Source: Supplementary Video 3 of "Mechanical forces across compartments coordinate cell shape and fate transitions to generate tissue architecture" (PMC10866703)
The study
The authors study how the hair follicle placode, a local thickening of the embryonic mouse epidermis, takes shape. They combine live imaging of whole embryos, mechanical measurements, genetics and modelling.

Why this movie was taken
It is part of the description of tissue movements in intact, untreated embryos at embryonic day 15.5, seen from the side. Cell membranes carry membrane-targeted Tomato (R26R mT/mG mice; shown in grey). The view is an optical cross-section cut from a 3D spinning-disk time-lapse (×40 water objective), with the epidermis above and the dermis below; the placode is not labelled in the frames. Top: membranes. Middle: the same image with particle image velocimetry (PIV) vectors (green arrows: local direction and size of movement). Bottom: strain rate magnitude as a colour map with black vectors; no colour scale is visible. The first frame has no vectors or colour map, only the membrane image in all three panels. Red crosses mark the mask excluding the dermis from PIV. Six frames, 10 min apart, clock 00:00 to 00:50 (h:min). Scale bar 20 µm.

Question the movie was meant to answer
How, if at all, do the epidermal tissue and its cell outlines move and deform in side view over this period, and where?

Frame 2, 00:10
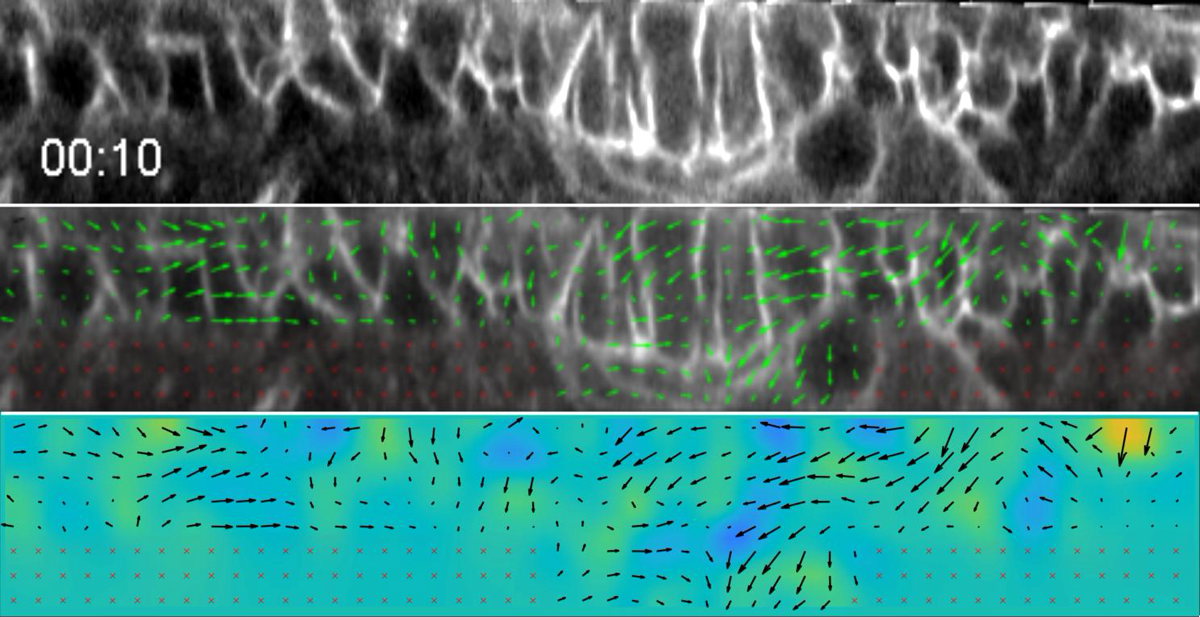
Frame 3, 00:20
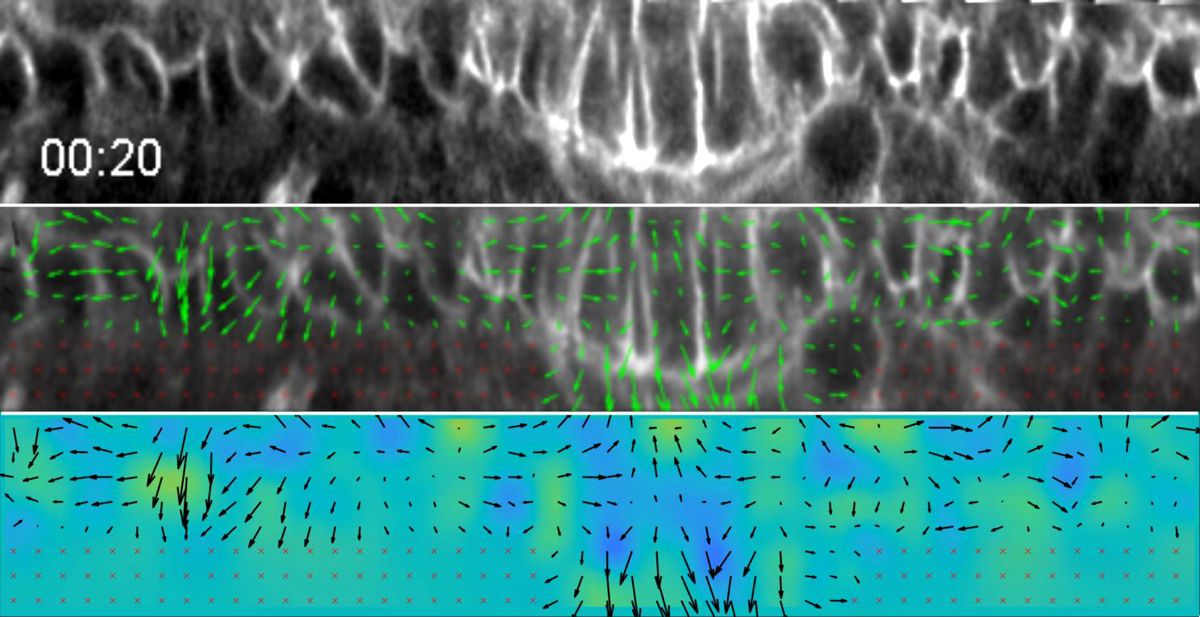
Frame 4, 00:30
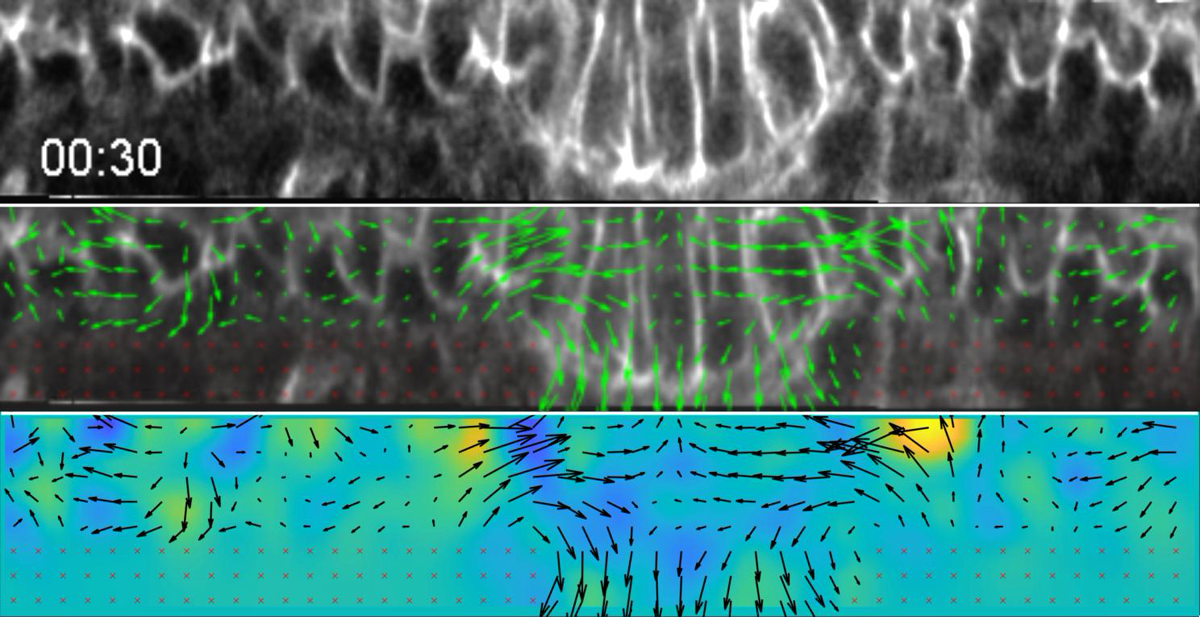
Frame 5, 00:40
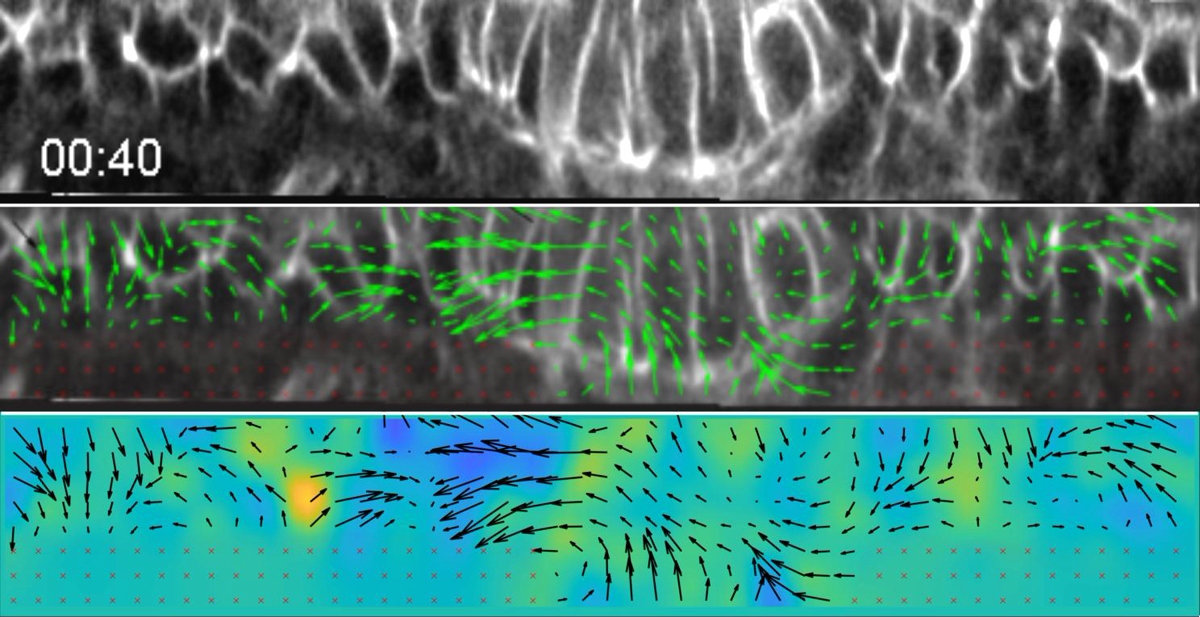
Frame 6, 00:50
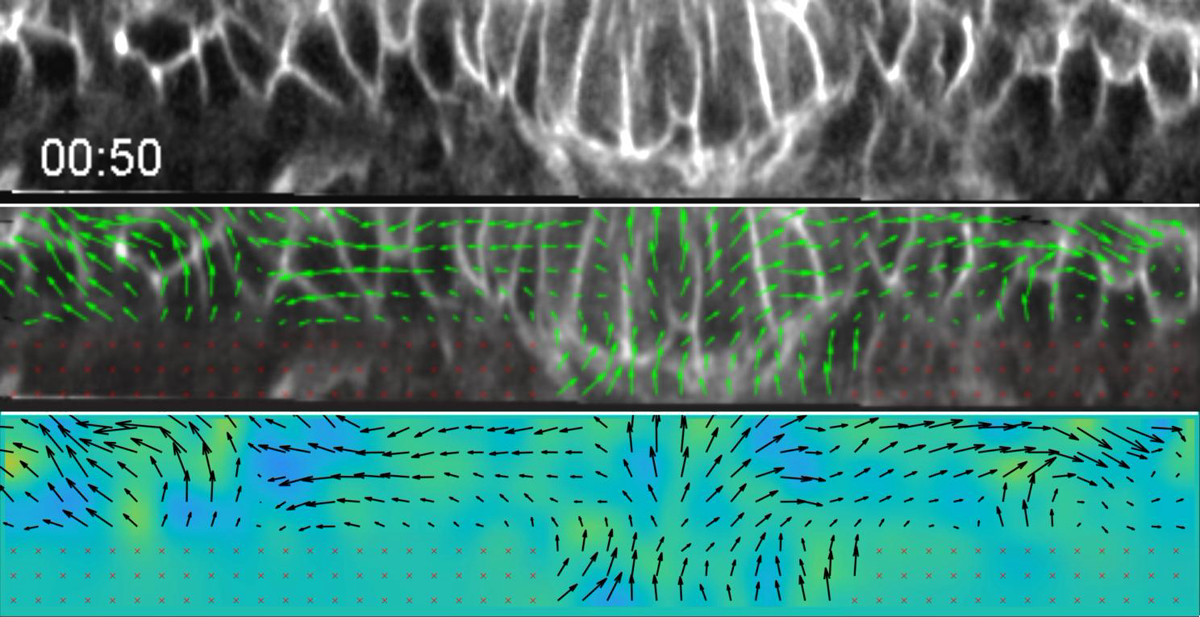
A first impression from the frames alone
Placode narrows and descends, then widens and rises, with incomplete recovery. Seen: up to 00:30 the upper two-thirds narrow (central group from about 23 to 19 µm wide) while the base drops. At 00:40 and 00:50 both partly reverse. Width recovers near the top, but lower levels stay 1-2 µm narrower and the base ends about 1.5-2 µm deeper. Known: other folding epithelia can use contraction pulses whose gains are partly retained. Inference: placode budding may advance by strokes with elastic recoil rather than a steady push, with shape retained at depth more than near the top. This is one cycle only, and a focal plane shift around 00:30 may contribute.

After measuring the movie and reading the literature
Hair placode squeezes down, then partly springs back
In one optical slice of one budding mouse hair follicle, the tissue narrowed and moved down for 30 minutes and then partly widened and rose, which fits the contract-and-relax fluctuations the source paper already reports; whether any shape change is kept at depth is not shown.

A hair follicle begins as a thickened patch of epidermis that bends into the dermis. The first reader saw this patch narrow and descend until 00:30, then partly reverse, and proposed budding by strokes with elastic recoil, the new shape being kept mainly at depth.

First, what failed or could not be tested. At the lower level two left junctions are visible in frames 1-2 and one afterwards. Measured from the outer one, the bud ends 1.7 µm narrower; from the inner one, exactly as wide as it began. Retained narrowing at depth is therefore not established. The cells cannot be followed in 3D, and no second side view exists.

What is seen, in 1 of 1 placode: the mid-height width falls from 22.4 to 18.7 µm and returns to 21.5 µm, and the base drops 3.3 µm and rises 2.0 µm. Against the flanking epidermis the base is 2.5 µm deeper at 00:30 and 1.2 µm deeper at 00:50. Smoothing choices usually change widths by about 0.1 µm. Drift common to the tissue does not explain this. But the bud tapers, so sinking alone gives part of the apparent narrowing, the right basal spot rises later than the left, and the slice changes somewhat. A simple slip off centre should make the bud shallower, not deeper (inference).

Top views give limited support. In the E15.5 movie (1 of 1) the placode contracts, expands, contracts and expands, varying more than all 26 control discs; an injected contraction was recovered at about 80%. Yet there is no net contraction over the movie, which speaks against a gain kept in that plane, and image similarity inside the placode falls near the second contraction, so out-of-plane change may contribute. At E14.5 the swings barely exceed controls.

The paper already holds the main idea. Fig. 2c traces the base of these frames, deepest at 30 min; Fig. 2b plots divergence changing sign; the text attributes downward budding to continuing contraction with plastic deformation. Its caption's 'progressive constriction' omits the reversal. Referees debated single versus repeated contractions, and 'fluctuations' was adopted. Fig. 3 and Fig. 6 show no recoil. Ratcheted pulses are known in Drosophila, and elastic recoil in cut tooth placodes.

Verdict: a probable reversible stroke in one placode, in substance already in the source paper. Elastic recoil and its cause are untested; depth-specific retention is unproven.

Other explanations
1. Deep retention is a switch of junction plus taper of the bud (about 75%). For: with the inner left junction, net narrowing at y=105 is zero; sinking of a tapered shape predicts part of the rest. Against: at y=80 only one left junction was resolved and 1.1 µm remains after the taper correction.
2. Slice or registration shift: a contributor about 65%, the main cause about 25%. For: cell profiles change, volume edges appear, flank displacement is uneven; drift correction was partly manual and the view is an oblique slice. Against: a slip off the centre of a dome should give narrower and shallower, but it became narrower and deeper (inference); flanks moved only 0.8 µm.
3. Mitotic rounding or local rearrangement, contributor about 25%. For: large round profile at right in frames 3-5, branched basal junction at frame 6, unequal timing of the two basal spots. Against: both spots descend. No nuclear label, so untested.
4. Steady descent plus noise or whole-embryo motion, about 10%. Against: reversal over two intervals and movement relative to flanks.

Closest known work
Nearest, opened: PMC10866703 (the source): same frames, contraction-relaxation and net plastic descent. Left as new: only a measured size for the side-view reversal in 1 placode; depth-specific retention is not established.
PMC7403717 (opened, ratcheting passages): Drosophila mesoderm apical pulses with relaxation or ratcheting; same principle, single-cell surfaces rather than a whole mammalian bud.
PMC4784948 (opened, passages): tooth placodes bend elastically and recoil after cutting; induced, not spontaneous.
PMC7217937 (opened, passages): salivary gland and tooth central cells move down, outer cells up; no reversal in the passages returned.
PMC12768271 (opened, one passage returned): hair placode budding; it does not mention pulses.
PMC4445457, PMC5589913 (not opened, abstract openings only): ratcheted pulses or steps in Drosophila.

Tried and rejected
Dermis as a fixed reference: the left streak was lost after frame 3 (correlation 0.54, 0.46 and 0.42 at frames 4-6, two of the shifts at or near the search limit). Vertical strain in the upper placode: shifts inconsistent because junctions run vertically. Depth-specific retention: rejected as unproven after the identity test. Net contraction in Movie 2: not found. Focus change as the whole cause of Movie 2's swings: not supported by brightness or sharpness, though the fall in similarity keeps it open in part. E14.5 is not a negative control, since the paper reports fluctuations there. Movie 1 was requested twice.

